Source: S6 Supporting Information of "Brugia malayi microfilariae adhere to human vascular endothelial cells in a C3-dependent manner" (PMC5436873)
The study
Microfilariae (Mf) are the first-stage larvae of filarial nematodes and live in the host's blood. Those of Brugia malayi appear in peripheral blood on a daily cycle and otherwise stay mostly in lung capillaries. The authors culture Mf with human cells to study how the larvae interact with the vessel lining.

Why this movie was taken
It is a species comparison. Mf of Litomosoides sigmodontis, a rodent filarial nematode described as non-periodic, were obtained by peritoneal lavage of infected gerbils and co-cultured with a layer of human umbilical vein endothelial cells (HUVEC) in medium with 10% human serum. After 24 hours the co-culture was viewed by phase contrast microscopy (magnification 10x). Single panel, circular field of view; no stain or fluorescent marker is described for this movie. No clock or scale bar is visible in the frames provided; frame interval and duration are not stated. The paper does not say whether loose Mf were washed off before filming.

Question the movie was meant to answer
How do L. sigmodontis Mf behave when cultured with a layer of human endothelial cells?

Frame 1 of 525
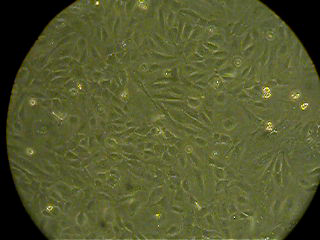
The human endothelial cells have formed a nearly continuous, flattened sheet, a simplified stand-in for the vessel lining that blood-dwelling larvae meet. In phase contrast the spread cells appear as faint, low-contrast spindles and polygons packed side by side, locally aligned in swirls; with no flow to orient them, that patchy alignment is expected. After 24 hours with the parasite, the sheet shows no large bare gaps, so most cells remain spread and attached. Scattered bright, rounded bodies are probably endothelial cells that have rounded up or died, or debris, though some of the irregular bright clusters could be coiled larvae.

The other partner is the *L. sigmodontis* microfilaria, a slender, muscular larva that swims by throwing its body into bends. A still frame cannot separate a thin larva from a cell edge with confidence, and even the short, bright rod on the sheet remains ambiguous; movement will have to identify them.

The experiment asks whether these larvae stay free or become held by the endothelium. A free larva should thrash and change place, whereas an attached one should writhe around a fixed point. In *B. malayi*, binding to lung vessel lining is one possible explanation for daytime retention; this non-periodic species provides the comparison.

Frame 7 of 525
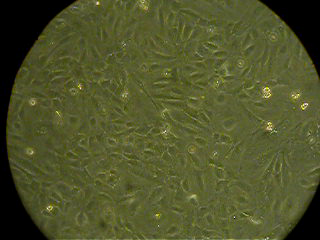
The microfilariae now reveal themselves by movement: at least four or five are alive and bending vigorously after 24 hours with the endothelium. The ambiguous rod on the left side of the sheet is one of them, as it folds, blurs and straightens from frame to frame; others near the centre and low in the field do the same. Nematodes bend by contracting longitudinal body-wall muscle on one side against a pressurised body cavity. These larvae also seem to tip in and out of the focal plane, so often only part of each body is sharp.

Each larva stays within about the same small patch despite this effort. Meanwhile several ring-like, out-of-focus bodies, probably floating cells, drift slightly in a common direction, suggesting a weak current in the medium. A bright, irregular body just below the central larva slides the same way by more than one ring radius, so it is a loose clump rather than part of the sheet. Larvae holding position could be tethered, but so few frames cannot exclude thrashing without net progress. The large bright clusters near the right rim keep their shape, making active coiled larvae less likely there. The endothelial sheet is unchanged.

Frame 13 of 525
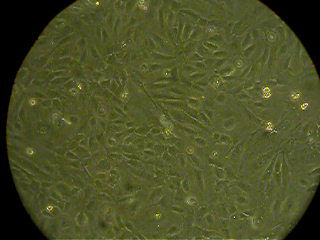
Several *L. sigmodontis* microfilariae keep thrashing without travelling, and in some the motion now looks like pivoting. The central larva sweeps its visible part upward, sideways and downward from about one point, just above the bright body that slid earlier and has now paused, and the larva in the upper right swings beside another bright body. Part of each larva is probably held there, by an endothelial cell or by debris stuck to the sheet, while the free part lashes above it. The larva low in the centre folds, extends and compacts within its patch but shows no clear fixed point.

Posture changes almost completely from one frame to the next, so the body-wall muscles bend these larvae faster than the frames can follow. The floating rings rock back slightly, by less than half a ring radius against their earlier direction, so the medium is sloshing rather than flowing steadily. That movement is smaller than the larvae's own excursions, so it cannot yet test whether they are anchored; microfilariae can also thrash in still medium with little net progress. The endothelial cells neither shift nor visibly retract under the pulling.

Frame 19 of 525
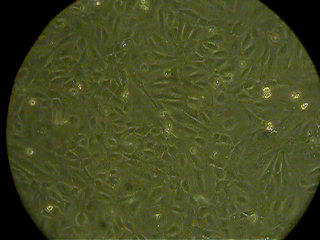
Several *L. sigmodontis* microfilariae keep beating about fixed sites, and the case for local holding is a little stronger. The central larva's free part folds, hooks and re-extends on the same side of its bright neighbour, which now creeps only slightly, and the upper-right larva still swings beside its own. A larva near the lower-right edge now shows the same pattern, lashing out from a short, bright structure on the sheet and returning to it.

Three floating rings swing forward together by nearly one ring radius, more than recovering their backward rock, while these larvae gain no matching displacement, as expected if something resists both the current and their own thrusts. Active swimming against so brief a surge could also do this, so attachment remains an inference, and debris is as plausible a partner as an endothelial cell. The lower-central larva ends slightly along the drift direction, but most of that shift came in one frame and is within its normal excursions. The endothelial sheet shows no visible change.

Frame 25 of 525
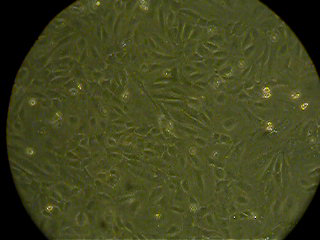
The microfilariae keep thrashing, and the contrast between held and possibly free larvae is a little clearer. The central larva folds into a compact mass, opens into a hook and lengthens again, always on the same side of its bright neighbour, which does not move. The upper-right larva likewise opens into a V and refolds beside its own. Alternating body-wall contractions would produce these postures, while a held end would keep the work from becoming travel.

The lower-central larva has no such pivot. It curls, straightens and curls again, ending roughly one coiled-body width closer to the lower edge of the field. The floating rings barely moved, so current alone does not explain this shift; it is probably the larva's own bending, although it moved back and forth on the way and this may be wandering rather than directed swimming. The lower-right larva still lashes from the same site, then largely drops from view, probably by folding or tipping out of focus. The endothelial sheet is unchanged.

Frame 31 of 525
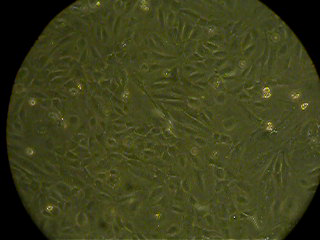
The larvae are still turning muscle work into posture changes rather than travel, which fits local holding without proving it. The lower-right microfilaria, which had nearly vanished, again stretches out from the same bright structure on the sheet, so its disappearance was folding or tilting out of focus, not departure. The central larva compacts, hooks and finally extends away from its bright neighbour, still on the same side. That neighbour stays put, but its outline shifts as the larva moves, so part of it may be the larva's own held end rather than a separate cell or debris.

The left larva folds and straightens in place, with no obvious anchor. The lower-central larva curls and uncurls back and forth without continuing toward the lower edge, so its earlier shift was probably wandering rather than directed swimming. The floating rings creep only slightly, making this a weak test of anchorage. The endothelial sheet remains intact and shows no visible response.

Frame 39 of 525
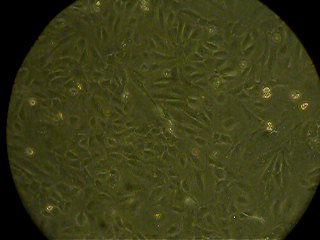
The lower-right microfilaria now gives the clearest sign yet of being held: one end stays at the same spot on the sheet while the rest swings from a steep to a flatter angle, back, and flat again. Body-wall muscle bending a free larva would normally displace both ends, so this end is probably stuck, though to an endothelial cell or to debris cannot be told.

The central larva keeps sweeping its free part around a single point that lies short of its bright neighbour, and ends faint and out of focus, pointing away from it. The neighbour has tightened into two compact bright spots and come to rest. The gap between them makes it less likely that the neighbour is what holds the larva; the endothelial cell below the pivot is as plausible. The upper-right larva opens into a loop and extends again beside its fixed body.

The lower-central larva curls and uncurls without an anchor, ending slightly against the floating rings' slow drift. The shift is within its usual excursions, which fits wandering. The endothelial sheet does not visibly respond.

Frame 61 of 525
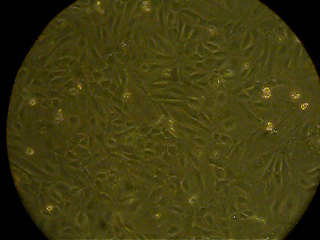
The held larvae resist a drift that carries loose bodies along, the best test of anchorage so far. Three floating rings move a little under one ring radius further in their shared direction, while the lower-right larva keeps lashing from the same end. The central larva points away from its bright neighbour, compacts, swings out again and ends angled away on the same side, always about the same point. The upper-right larva rises, opens into a V and stretches beside its fixed body. Alternating body-wall contractions drive these bends; a held end probably keeps them from becoming travel, though to endothelium or debris remains unknown.

A further microfilaria at the upper edge offers a contrast. It folds and stretches as it passes a bright body stuck at the rim, and its whole patch of movement shifts along the drift, so larvae that are not held do change place here.

The lower-central larva curls and uncurls without an anchor, ending slightly along the drift, within its usual wandering. The left larva also stays put without a clear anchor, showing that staying in place alone does not prove attachment. The endothelial sheet shows no visible response.

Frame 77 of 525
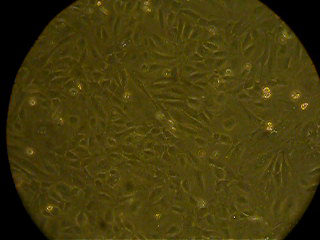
A travelling *L. sigmodontis* microfilaria swims into the field over the upper-right rim. It appears at the very edge early in this stretch and works inward, flipping between a C, a straight bar and an arc with nearly every frame, and it ends beside a floating ring. Its path runs against the rings' weak drift and is several times longer, so bending is producing real travel, as expected of a larva with nothing holding it.

The held larvae keep their sites. The lower-right one folds into a compact spot beside its fixed end, then swings out steep and flat again, so shortening does not free that end. The central larva extends, folds back and ends as a rounded body beside its beaded neighbour. The upper-right larva reaches out and recoils beside its own partner.

The lower-central larva briefly blurs into a long, faint streak, probably lifting out of focus, then curls again within its usual range. With the rings moving only about half a radius, anchorage is tested only weakly here. The endothelial sheet shows no visible response.

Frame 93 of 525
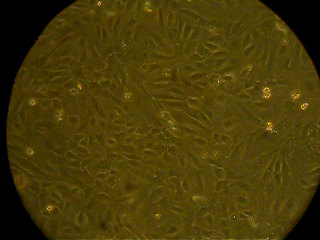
The larva that swam in over the upper-right rim keeps travelling: still flipping between arcs and bars, it moves on along the rim, farther against the rings' drift, and becomes a streak at the edge of view. Its muscle work turns into displacement, in the same medium where other larvae beat on one spot.

The left microfilaria stays put without an obvious anchor. It opens from a compact fold into a long, blurred streak, curves, then compacts again over about the same spot, with both visible ends shifting. A grip near mid-body or out of focus would do this, as would balanced bending in nearly still medium.

The lower-right larva beats repeatedly between flat and steep around the same end, still consistent with holding. The central larva hooks, folds and loops about its own pivot, sometimes close enough to overlap its bright neighbour. The upper-right larva keeps stretching and recoiling at its site.

The lower-central larva briefly shifts sideways, then returns. Floating rings creep at most half a radius, a weak anchorage test. The endothelial sheet shows no visible response.

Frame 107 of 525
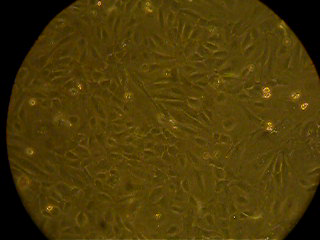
The lower-central microfilaria, which I had treated as unanchored, now shows a hint of a pivot. It balls up, then blurs into a fan or V several times, with the blur narrowing to about the same low point while the other side spreads. Fast side-to-side bending around a briefly held end or fold would do this, but the body is too out of focus to separate a grip on the sheet from a free larva bending at its middle. Its earlier wandering argues against firm, lasting attachment.

The lower-right larva swings from steep to flat about its usual end, while the floating rings drift on by about half a radius. The central and upper-right larvae likewise stretch and fold at their own sites. The left larva compacts, arcs and opens in place. The travelling larva at the upper-right rim drops out of sight by the end of this stretch, leaving only a compact bright body at the edge, so it has probably swum on out of the field. Bending at the fixed sites shows no sign of tiring, and the endothelial sheet no visible response.

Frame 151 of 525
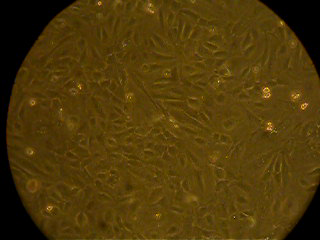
A free microfilaria supplies the control this scene lacked. A faint, looping larva, out of focus to the left of the central one, is carried steadily along the drift at about the pace of the floating rings while it thrashes. Thrashing alone therefore does not stop the current from moving a larva here. Over the same frames rings advance about one to one and a half ring radii, but the central, upper-right and lower-right larvae bend repeatedly at unchanged sites, which strengthens the case that each is held.

The lower-right larva swings from flat to steep, but a short straight stretch at its base hardly moves. If that stretch is its own body rather than a cell edge, more than its tip may be held. The ring at the lower-left rim is carried freely, and one ring elsewhere slides over a neighbour that barely shifts, so some round bodies are probably stuck to the sheet or sit in slower medium near it.

The lower-central larva weakens my pivot reading: it gathers into a bright point at its low spot, then fans out and leaves it. Yet it is not carried away either. Bends that merely cancel would not resist a current, so it must swim slightly upstream, lie in slower medium or be held out of focus. The endothelial sheet shows no visible response.

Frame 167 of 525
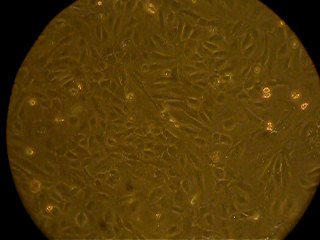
The held microfilariae keep spending muscle work on bending rather than travel. The lower-right larva swings its free part from steep to a hook, back to steep and then flat, while the short straight stretch at its base keeps the same angle. That fits more than its tip being held, although the stretch could still be a cell edge lying under the pivot. The central larva's free part reaches sideways, bunches up and ends hooked beside its bright neighbour. The upper-right larva stretches, lifts and finally loops beside its own partner.

The lower-central larva flips between a sharp rod, a blurred patch and a small curl as it moves in and out of focus. Its position wanders by about one coiled-body width and ends near where it began, which again argues against one lasting grip.

The floating rings advance only about half a radius, so this stretch tests anchorage weakly. The endothelial sheet shows no visible retraction or gaps.

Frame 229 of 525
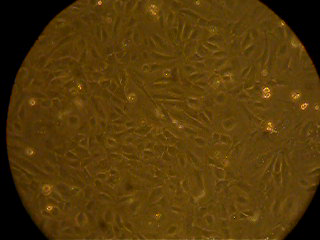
The central microfilaria passes its strongest test so far. Several floating rings are carried about two ring radii, and the bright neighbour, which had rested beside it, now slips along the drift by about one radius, yet the larva keeps fanning about its own unmoved point. Whatever holds it is therefore not that neighbour; an endothelial cell, or debris stuck to the sheet under the pivot, is more likely. The free larva drifting in from the left reaches the space just below it, and the two overlap in some frames.

The left microfilaria now looks more like a held larva than my earlier notes allowed. One end keeps returning to almost the same point while the rest hooks away, compacts, straightens steeply and finally blurs, probably lifted above the focal plane. The end is too blurred in some moments to show unbroken contact.

The lower-right larva swings flat and steep from the same base, and the upper-right larva keeps working at its site. The lower-central larva curls, opens and shifts both ways, ending within its usual range. A larva again swims inward over the upper-right rim near the end, perhaps the earlier one returning. The endothelial sheet shows no visible gaps or retraction where the larvae pull.

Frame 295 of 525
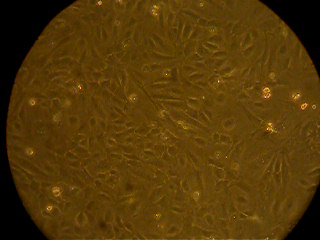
Holding and carriage now separate more clearly. Floating rings travel about two ring radii and the central larva's bright neighbour slips about one, elongated along the drift, while the central larva folds, hooks and stretches about the same point as before. The free larva below it thrashes close by, so some loops there belong to a second animal.

The ring that entered at the lower-left rim has sharpened into a pair of bright spots and is slowing. A floating cell sinking toward the sheet would do both, because medium moves more slowly near a surface; it may also be starting to stick.

The larva at the upper-right rim works farther inward, against the drift, up to the compact bright body at the edge, after which the two cannot be told apart and only a faint, out-of-focus patch remains. The left microfilaria's two blurred parts stretch, compact and reopen, ending slightly upstream. Neither part is carried with the rings, so swimming upstream or a grip out of focus remains possible.

The lower-right larva folds, swings steep and flattens about the same base, and the upper-right larva still works at its site. The lower-central larva curls and opens within its usual range. The endothelial sheet shows no visible retraction.

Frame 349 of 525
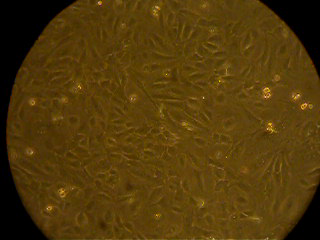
The second moving body below the central microfilaria is probably the free larva that drifted in from the left, not the central larva's other end. It opens into loops and arcs while its whole patch moves on along the drift at about the rings' pace, and the distance between the two animals grows. The central larva stays behind: its free part folds and ends steeply upright about an unmoved point, although the bright neighbour slips another ring radius or so. One larva that is carried and one that is not, side by side in the same medium, make a local grip on the central larva likely.

The lower-right larva swings steep, flattens, shortens and flattens again about the same base, while several floating rings travel roughly one and a half to two radii. The upper-right larva refolds, then stands up as a branched-looking shape beside its fixed body, probably a folded larva.

The left larva ends near its starting place, so its earlier upstream shift did not continue. The lower-central larva wanders both ways and finishes slightly downstream. The endothelial sheet shows no visible retraction.

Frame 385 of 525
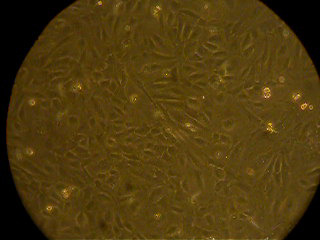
The central microfilaria again stays where it was while loose bodies pass it. Floating rings travel one to one and a half radii and the bright neighbour slips roughly half as far, but the larva's upright, folded and flattened postures all open from the same point. The neighbour was therefore never its anchor; the grip, if there is one, lies under the pivot, where an endothelial cell or stuck debris cannot be distinguished. The free larva below alternates between a small loop and long streaks and is carried farther along, closing on the slower neighbour.

The lower-right larva also still fits holding: it folds, swings steep, flattens, shortens and finishes steep about the same base. The upper-right larva flattens sideways, hooks and stands up again at its site.

Another larva comes over the upper edge of the field and curls just inside it, so unheld animals still enter the view. The lower-central larva ends upstream after wandering both ways, so its previous downstream shift was not passive carriage. The left larva's blurred parts also finish displaced, one nearer a bright cluster, without clear contact. The endothelial sheet shows no visible retraction.

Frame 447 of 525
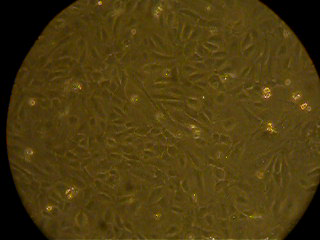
Carriage continues at its steady pace, and over this long stretch it sets apart what is held: several floating rings travel about two radii, yet the lower-right larva flattens, shortens, swings steep and flattens again about the same base. The upper-right larva loops, then stretches sideways at its site, and the central larva keeps folding about its own point.

The free larva that drifted in below the central one alternates between loops and upright streaks, then catches up with the bright neighbour and packs tightly against it. The gap to the central larva is now wide, with no visible connection, as expected of two animals. The neighbour was there long before this larva arrived, so it is a separate loose clump or cell, though the larva may now be tangled with it.

The neighbour slips about one radius along the drift. The cluster near the lower-left rim, once a freely carried ring, now moves less than one radius, as a cell that has settled and begun to stick would. The spread endothelial cells neither shift nor visibly retract.

The lower-central larva balls up, straightens and ends near where it began. It is not carried like the free larva, but it shows no fixed point, so how it stays is unresolved.

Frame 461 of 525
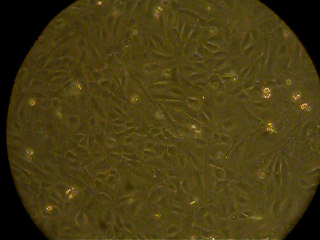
The left microfilaria now seems to work beside the bright cluster near it. Its upper blurred part stretches away as a streak, hooks and folds back against the cluster, as a larva caught at one end would. Its lower part bends separately and finishes slightly against the drift. With no clear body joining the two parts, they could be two ends of one larva, out of focus between, or two animals.

Near the centre, the held larva lengthens and rounds up alone about its usual point. The free larva that was carried past it stays folded against the bright neighbour and moves on with it, so loose bodies and a drifting larva can become entangled.

The lower-right larva shortens, swings steeply down, hooks and flattens at its usual site, and the upper-right larva lifts, bends and stretches sideways again. The lower-central larva balls up, straightens, loops and ends slightly lower, within its normal wandering. Floating rings advance only about half a radius, a weak anchorage test. The endothelial cells show no visible retraction.

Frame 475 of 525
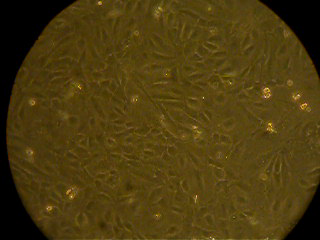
The microfilariae still convert body-wall contractions into bending at their own sites. The lower-central larva runs through a full cycle: it rounds into a blurred coil, stretches into a fan, narrows to an upright rod, shrinks to a bright point and ends as a forked shape. It finishes slightly upstream of where it began, within its usual wandering, again without a visible grip.

The lower-right larva swings between flat and steep from the same base, ending faint, probably tilted out of focus. The upper-right larva opens, stretches and retracts at its site, while the left larva's upper part again reaches out from the bright cluster.

Near the centre, the held larva lengthens downward and then blurs beside its pivot. A pale line runs from there toward the bright neighbour, but it does not move when the larva does, so it is probably the edge of an endothelial cell rather than a body joining two ends. The carried larva keeps folding against the neighbour.

The floating rings move only about half a radius, a weak anchorage test. The endothelial sheet shows no visible retraction.

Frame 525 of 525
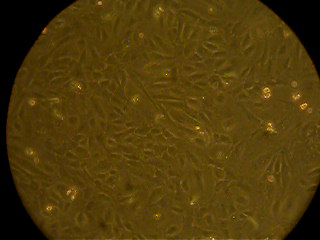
The larvae end the movie still bending vigorously. Several floating rings travel about one and a half to two radii, while the lower-right larva flattens, shortens and swings steep again around the same base. The central larva rounds up, hooks and stretches about the point it has kept since the first frames, and the upper-right larva bends and refolds at its site. These three are the best candidates for holding.

The left larva looks less held: its visible parts finish upstream, away from the bright cluster, so my suggestion that it was caught there is weakened.

The free larva carried past the central one now loops and arcs at the leading side of the bright neighbour, and both move slightly farther downstream. The larva near the upper edge keeps curling and ends a little against the drift, as a swimming, unheld animal could.

The lower-central larva fans, narrows and finishes slightly upstream. It has stayed within its patch throughout while rings crossed many times their own radius, so something retains it, but no fixed point is visible. Overall, thrashing in place is clear and local holding of some larvae is likely; what they hold is not resolved. The sheet shows no visible retraction.

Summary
*L. sigmodontis* microfilariae bend by contracting body-wall muscle against a pressurised body cavity. Whether bending becomes travel depends on the medium and on any grip. No clock is visible, so times are frame numbers. At frame 1, human endothelial cells form a nearly continuous sheet. By frame 7, at least four or five larvae are thrashing, and they remain vigorous to frame 525. The medium rocks back and forth until about frame 30, then a slow, nearly steady current carries floating rings across the field. Against it, the lower-right, central and upper-right larvae each keep bending about one unmoved site. Other larvae do move: one is carried from left of the central larva to well past it at about the rings' pace, and others swim in over the upper-right rim (frames 61–106 and 219–260) and the upper edge. The lower-central and left larvae stay in their patches without a clear fixed point. A bright clump beside the central larva comes to rest by about frame 31, then slips away from about frame 150 while the larva stays, so it is not the anchor. The endothelial sheet shows no visible gaps or retraction.

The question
After 24 hours with human endothelial cells, these larvae are alive and thrash vigorously, and they behave in two ways. Three look locally held: the lower-right and central larvae fan about a fixed point throughout, and the upper-right larva keeps its site (frames 39, 151, 229, 349, 525). Others are free, either carried with the current (frames 107–447) or swimming against it (frames 61–95, 219–260). The lower-central and left larvae are retained, but how is unclear. Firm binding to endothelium itself is not shown, because contact is unresolved and stuck debris could be the partner. The study's static *B. malayi* film also shows larvae beating at fixed sites beside others sweeping freely across the field. These two films, without counts or a cell-free control, cannot establish a species difference or an endothelial effect.

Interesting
1. A thrashing larva is carried past the central larva at about the rings' pace, while the central one stays put (frames 107–447). A grip on the central larva is the simplest explanation; different heights in the current are the main alternative. I am fairly sure of the contrast, moderately sure of the grip. High-magnification focal stacks with labelled endothelial membrane, plus stepped flow, could identify the held end and its partner.

2. The lower-central larva keeps its patch for the whole movie while rings cross many times their own radius, yet its bending fills a disk with no visible pivot. Bends that merely cancel would not resist a current, so it may be held near mid-body, lie in slower medium, or swim steadily upstream. I am sure it stays, not why. Comparing live with immobilised larvae, and beads at known heights, would separate these.

3. A ring entering at the lower-left rim sharpens into bright spots and slows almost to a stop (frames 107–475). This looks like a cell sinking into slower medium and perhaps sticking to the sheet. I am sure of the slowing, unsure of adhesion. Viability and endothelial stains, focal stacks and larva-free cultures would test this and whether larvae cause rounding.

